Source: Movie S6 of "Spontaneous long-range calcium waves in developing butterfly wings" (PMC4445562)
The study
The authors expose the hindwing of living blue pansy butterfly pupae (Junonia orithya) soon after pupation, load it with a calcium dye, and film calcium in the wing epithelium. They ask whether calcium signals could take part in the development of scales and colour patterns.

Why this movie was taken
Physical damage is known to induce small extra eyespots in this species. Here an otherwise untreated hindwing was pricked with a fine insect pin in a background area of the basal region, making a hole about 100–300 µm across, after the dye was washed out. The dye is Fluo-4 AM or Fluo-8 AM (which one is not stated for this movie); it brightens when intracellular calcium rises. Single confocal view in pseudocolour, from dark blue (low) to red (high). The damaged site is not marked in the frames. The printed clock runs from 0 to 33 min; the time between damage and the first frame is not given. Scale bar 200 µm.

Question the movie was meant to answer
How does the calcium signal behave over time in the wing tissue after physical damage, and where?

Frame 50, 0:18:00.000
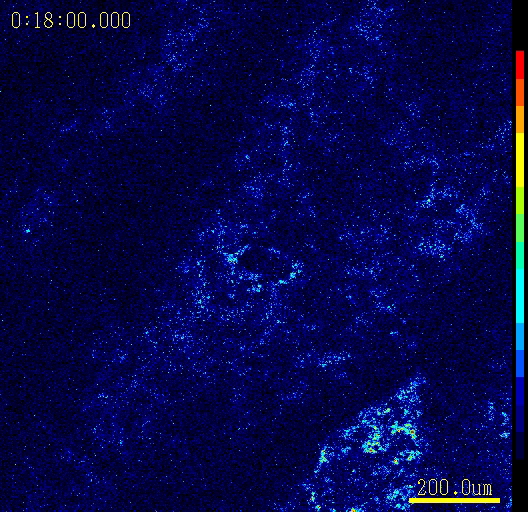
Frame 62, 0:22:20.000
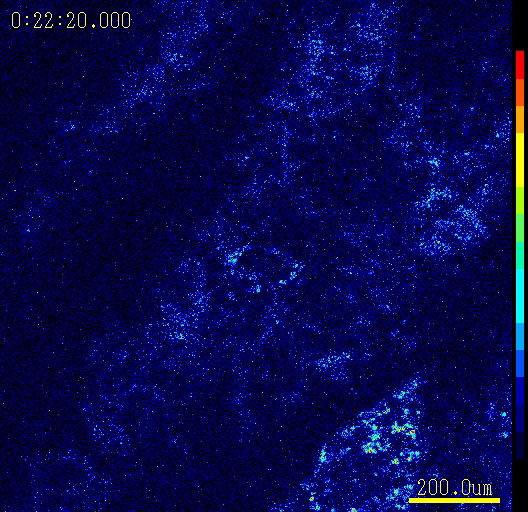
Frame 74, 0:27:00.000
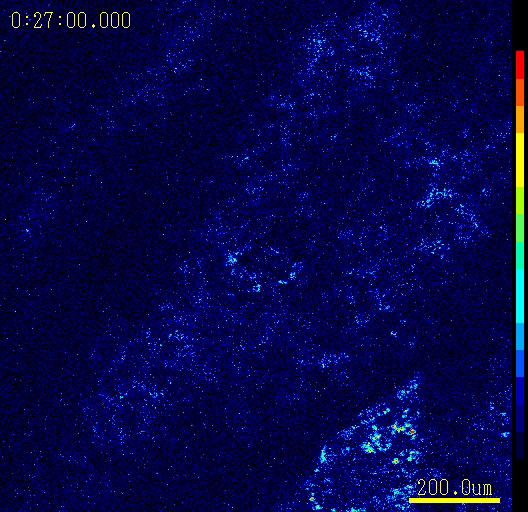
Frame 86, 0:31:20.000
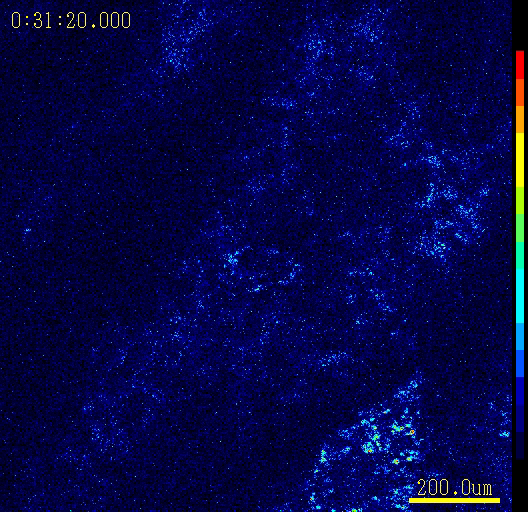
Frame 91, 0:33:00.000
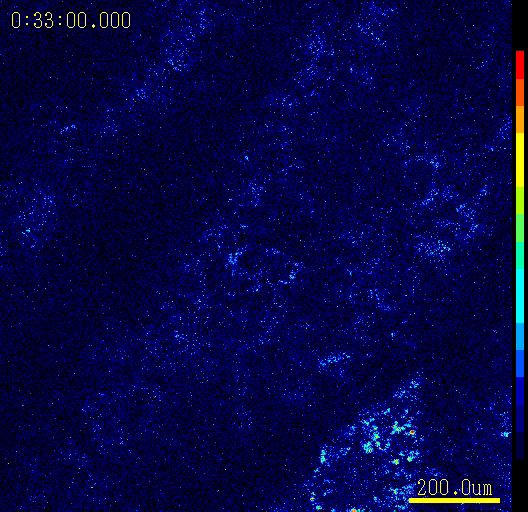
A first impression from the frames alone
One calcium wave may circulate in a closed loop (re-entry) instead of being restarted by a pacemaker at the wound. Seen: a rise leaves the gap margin near 18:40, is in the far region near 21:00-21:40, fills the broad patch by 22:20, lights the column between patch and gap at 23:40-24:20, and a new front leaves gap-side tissue toward the far region, which is bright again by 26:20-27:00. Each station fires after its neighbour, and the loop closes. Earlier rounds (far region 4:40, patch about 5:40, wound-side tissue about 9:10) partly fit the same sense. Inference: at the 2-5 µm/s measured in the notes, a loop of roughly a millimetre takes minutes, which is the order of the recurrence interval, so repetition would need no pacemaker. A dim or inexcitable area, or the hole itself, could anchor the wave. Established: excitable media can sustain waves circulating around obstacles. The notes describe reversals and several origins but do not consider a circuit. Against it: the link near 19:40 is weak, fronts collide at 11:00, and the last round fills the patch outward.

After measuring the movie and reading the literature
Circling calcium wave around wound not supported
In a pricked butterfly wing one calcium wave travels almost full circle, but only in one round out of six, and the wound edge fires again without a returning wave, so a wave endlessly circling is unlikely to drive the repeats.

The question is whether one calcium wave keeps circling back to the wound, or whether new waves start there or arrive from elsewhere. The decisive test, cutting one arm of the loop, cannot be run on a movie; what follows is timing only, from one wing.

The reader saw something real. A C-shaped front leaves the left edge of the hole at 17.5-18 min and misses the column of cells on the right. Signal reaches the far region and upper patch near 21 min, the lower patch at 21.9 and the column at 23.4; a new arc reaches the far region at 26 min. An annular kymograph shows a nearly continuous clockwise stripe.

But this order holds in 1 of 6 rounds, and the closing link is shown in none. Near 24 min the upper-left margin rises 0.33 min before the column, while the left margin rises 0.22 min after it, so the link is mixed. The return front belongs to a band sweeping the field, neighbouring compartment included. The second lap fades without lighting the column, yet a new wave spreads outward from the wound margin at 27.4 min. The supposedly inexcitable centre fires in five rounds. Winding on the proposed ring is marginal and depends on the annulus, p 0.04-0.4.

The method can see real rotation: undamaged Movie S3 winds for 21.6 min, about 5.3 turns, beyond every surrogate. S1, S2 and S7 do not stand out, with small null sets.

A last test went partly against my own first reading, a regular pacemaker at the left margin. Of 6 testable rounds, 2 clearly spread outward from it (17.5 and 27.4 min), 1 weakly (13.7), and 3 do not (9.6, 20.8, 23.6). So the best account is a mixture of wound-edge starts and waves from elsewhere, about 60%. One lap may have helped re-excite the wound side near 24 min. What makes the edge fire is untested. A small rotor lower-left of the hole (10.3 min of winding, p about 0.03) is possible but was found after the fact and is near noise on one arc.

The source paper plots this movie as wound-centred waves at about 5 min intervals (Fig. 4) and reports spirals only in undamaged wings. Later work in the species finds oscillations led by the wound centre or edge. What is new is only the negative test of a large circuit.

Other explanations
1. Large re-entrant loop sustaining the repeats (the finding): about 7%. For: clockwise stripe, first-pass miss of the column, left margin after the column by 0.22 min at 24 min, and the 23.6 min round not starting at the margin. Against: 1 of 6 rounds in order, closing link mixed, second lap fades, margin-first restart at 27.4 min. Winding on the ring is marginal and annulus-dependent: 5.3 min (p 0.05 sector shifts, 0.04 direction-neutral) or 3.3 min (p 0.37, 0.28).

2. One incomplete lap that helped re-excite the wound side near 24 min, without sustaining the repeats: about 30% (can coexist with the best explanation). For: stripe, left margin later than column. Against: a field-wide front arrives at the same time; upper-left margin leads.

3. Small rotor lower-left of the wound (ring radius about 105 µm, counter-clockwise, 20.3-30.3 min): about 15%. For: 10.3 min winding, longest in the movie; 1 of 60 surrogates reached it (p about 0.03). Against: found post hoc; lower-right arc near noise; two fronts light the ring at 24 and 28 min; outward spread at 27.4 min suits a point start at least as well.

4. Artefact (drift, display, splicing): under 3%; drift negligible.

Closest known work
Nearest: PMC4445562 (opened, source): same movie, wound-centred waves; spirals in undamaged wings. What is left as new is only the test: the wound movie does not show a sustained large circuit.
PMC11856899 (opened, keyword passages): same species after puncture; 5-7 min oscillations, earliest and strongest at centre or edge in most cases, attenuating outward; no circulating wave in the passages read.
PMC4980486 (opened, keyword passages): Drosophila wing disc waves after mechanical stress, recurring ex vivo at 13.9 min; no spiral passage returned.
PMC8601605 (opened, keyword passages): model with initiator and standby cells yields recurrent waves.
PMC5317010 (opened, keyword passages): recurring initiation points mapped in the wing pouch; no spiral passage returned.
PMC6004038, PMC7070090 (abstracts only): re-entry in cardiac sheets and rings, the general kind of mechanism proposed.

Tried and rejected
- A regular left-margin pacemaker at about 3.4 min (half-rises 17.5, 20.8, 23.6, 27.4, 31.1), claimed in my first draft: withdrawn. Only 2 of 6 testable rounds clearly spread outward from there, a third weakly; the 31.1 min rise is small (0.027).
- Pixelwise phase singularities on S6: too much noise.
- Winding around the dim centre: intermittent and ring-dependent.
- First S1/S2 scan assumed 20 s per frame; clocks give 11.1 s, so only a check is used. Null sets are small: S1 10, S2 10, S7 15; S7's 8.6 min equals its largest surrogate.
- Positive control: S3 spiral winds 21.6 min against a surrogate maximum of 13.3; 5.3 turns, rotational order 0.84 against 0.15 for the other sense.
- Negative control: synthetic rings give at most 2.3 min, but with uncorrelated noise and no second source, so they are an easy control.
- Frames are dropped (91 in 33 min); times interpolated between printed stamps.
- Not possible here: cutting or uncoupling one arm, which is the decisive test; faster imaging near the hole.

